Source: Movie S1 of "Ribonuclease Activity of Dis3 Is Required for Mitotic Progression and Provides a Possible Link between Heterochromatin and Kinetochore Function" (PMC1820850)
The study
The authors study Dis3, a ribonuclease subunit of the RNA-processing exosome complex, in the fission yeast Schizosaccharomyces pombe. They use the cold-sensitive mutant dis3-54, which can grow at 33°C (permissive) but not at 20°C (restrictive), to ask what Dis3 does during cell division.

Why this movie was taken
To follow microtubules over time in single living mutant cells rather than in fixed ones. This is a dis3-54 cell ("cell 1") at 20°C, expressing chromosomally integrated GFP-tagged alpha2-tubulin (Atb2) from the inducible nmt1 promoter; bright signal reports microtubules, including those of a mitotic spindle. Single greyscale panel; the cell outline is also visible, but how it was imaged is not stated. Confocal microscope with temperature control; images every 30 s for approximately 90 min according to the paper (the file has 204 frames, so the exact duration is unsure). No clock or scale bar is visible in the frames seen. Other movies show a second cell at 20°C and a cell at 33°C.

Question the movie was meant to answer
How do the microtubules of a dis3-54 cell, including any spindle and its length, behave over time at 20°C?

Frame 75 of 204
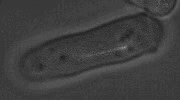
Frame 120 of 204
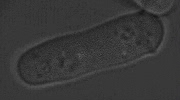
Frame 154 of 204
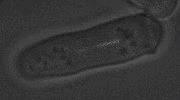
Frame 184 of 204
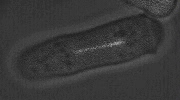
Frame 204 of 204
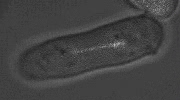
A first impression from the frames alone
Spindle elongates partway, then stays at about a third of the cell for over an hour without breaking down. Seen: GFP-Atb2 goes from a bar about a fifth of the cell long to just over a third between about frames 59 and 75, then gains almost nothing to frame 204 and remains one line whenever in focus. Known: wild-type anaphase B runs on until the poles near the cell ends, after which the spindle is dismantled. Inference: the cell occupies a long-lived intermediate state, longer than the earlier short spindle but without full anaphase. Motors could stretch the spindle while sisters stay joined, or anaphase B could begin and then jam. The two differ in whether the checkpoint and cohesion are still engaged.

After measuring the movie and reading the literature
Mutant yeast spindle stops at double length
In one cold-arrested yeast mutant cell the cell-division spindle doubles in length within about ten minutes and then stays at about a third of the cell length for about an hour, which is the elongated pre-anaphase spindle that the authors already measured and plotted for this same cell.

Two tests could not be run: there is no wild-type movie at 20°C, and there are no Z-stacks. The flat plateau rests on one cell of two.

Within that limit, the first reader saw something real. In this dis3-54 cell a short spindle forms from about frame 17, measures 22-27 pixels until about frame 60, about doubles by frames 70-84, and then stays near 46-56 pixels to the end, up to about 62 by other settings. That is about one sixth, then one third, of the cell. The measurement recovered artificial lines to within about 2 pixels. Focus shifts at the same moment, so I compared frames of equal focus: the spindle still doubles in 3 of 3 comparable bins. Against it, the late spindle has a dim middle, and without bridging that gap the measured length falls back to about 22 pixels. A continuous line is plain only in some frames. The exact onset varies between methods.

Both cold cells hold an intermediate spindle for a long time, but the second keeps lengthening, from 44 to 59 pixels by frame 134, and ends as two foci. The single 33°C cell goes from 29 to 76 pixels in about twelve frames, then loses its spindle and makes a septum.

The reader offered two readings: a stretched spindle under checkpoint arrest, or anaphase B that jams. The paper favours the first, in other cells. Securin persists; Mad2 is intense in 23 of 23 and Bub1 in 24 of 24 arrested cells, and deleting mad2 lets spindles extend fully. Centromere spots are read by the authors as metaphase-like. None of this was seen in the filmed cell, so its state is inferred, and weak kinetochore resistance as the cause of the extra length is untested. Long pre-anaphase spindles are known when kinetochore proteins or kinesin-8 fail.

The finding is not new. Figure 1D plots this very cell: about 2-2.5 µm until 20 minutes, a step at about 20-27 minutes, then about 4-5.5 µm to 90 minutes. My step, about 19-29 minutes after the spindle appears, agrees. The text reports 4-6 µm, no phase 3, frequent collapse and persistence for 60-80 minutes. Only the step-like rise goes unremarked, in one cell of two. Many cells with marked poles and kinetochores, imaged in Z-stacks, would show whether it is general.

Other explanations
1. Anaphase B starts and then jams (about 0.1). For: step-like onset in S1. Against: Cut2, Mad2 and Bub1 persist in arrested cells and removing Mad2 restores full extension. Not excluded in this cell.
2. Optical effect, focus or tilt (about 0.05 as full explanation). For: focus shifts as the step occurs and the spindle is tilted. Against: focus-matched frames still double in 3 of 3 bins; fixed-cell pole-to-pole averages are 4.5 against 2.5 µm. A modest true rise hidden by tilt is not excluded.
3. Cold alone or light damage: not directly tested. Against: wild-type cells at 20°C in the paper reach anaphase, and most wild-type cells at 15-40°C pass through three normal phases; but a 15°C spindle that failed to elongate is also shown. S3 differs in temperature as well as in phenotype.
4. Two separate asters rather than one spindle during part of the plateau. For: dim middle, and splitting with short gap bridging. Against: one continuous line again at frames 182-199. Unlikely.
5. Bleaching or splicing: no splices; bleaching would shorten, not lengthen, the measured line.

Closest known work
PMC1820850 (opened, the source): nearest; same cell, same curve, same conclusion. Left over: only that the rise in cell 1 is a step, which Fig. 1D shows but the text calls slow.
PMC6765184 (opened): klp6/klp5 mutants have long metaphase spindles (about 5.3 against about 2 µm) and delayed anaphase; klp5 dis1 type 2 cells keep elongating without sister separation, rather like cell 2. Differs in genes.
PMC4222959 (opened): kis1 and mis6 inner-kinetochore mutants have a dim spindle midzone, collapse, or no elongation past about 2 µm; shares the kinetochore link and dim middle, differs in length.
PMC10823497 (opened): wild type at 15-40°C, three phases in the majority of cells.
PMC316848, Goshima 1999 (not available; title only): metaphase spindle length is set by Mis12 and Mis6.

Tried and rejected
Lengths without a restricted lane picked up granules in the first 30 frames, and a spike-in there failed; replaced by a check, but their conflicting values are reported. Short gap bridging (3 or 15 px) splits the late spindle and loses the doubling; stated as a limit. A first statement that earlier focus cycles never show the long form had not been measured; it is replaced by the focus-matched test. S2 lengths after frame 137 and S3 lengths before frame 15 and after frame 41 are contaminated or failed and rest on viewed frames. The S2 kymograph axis missed the spindle and is not used.

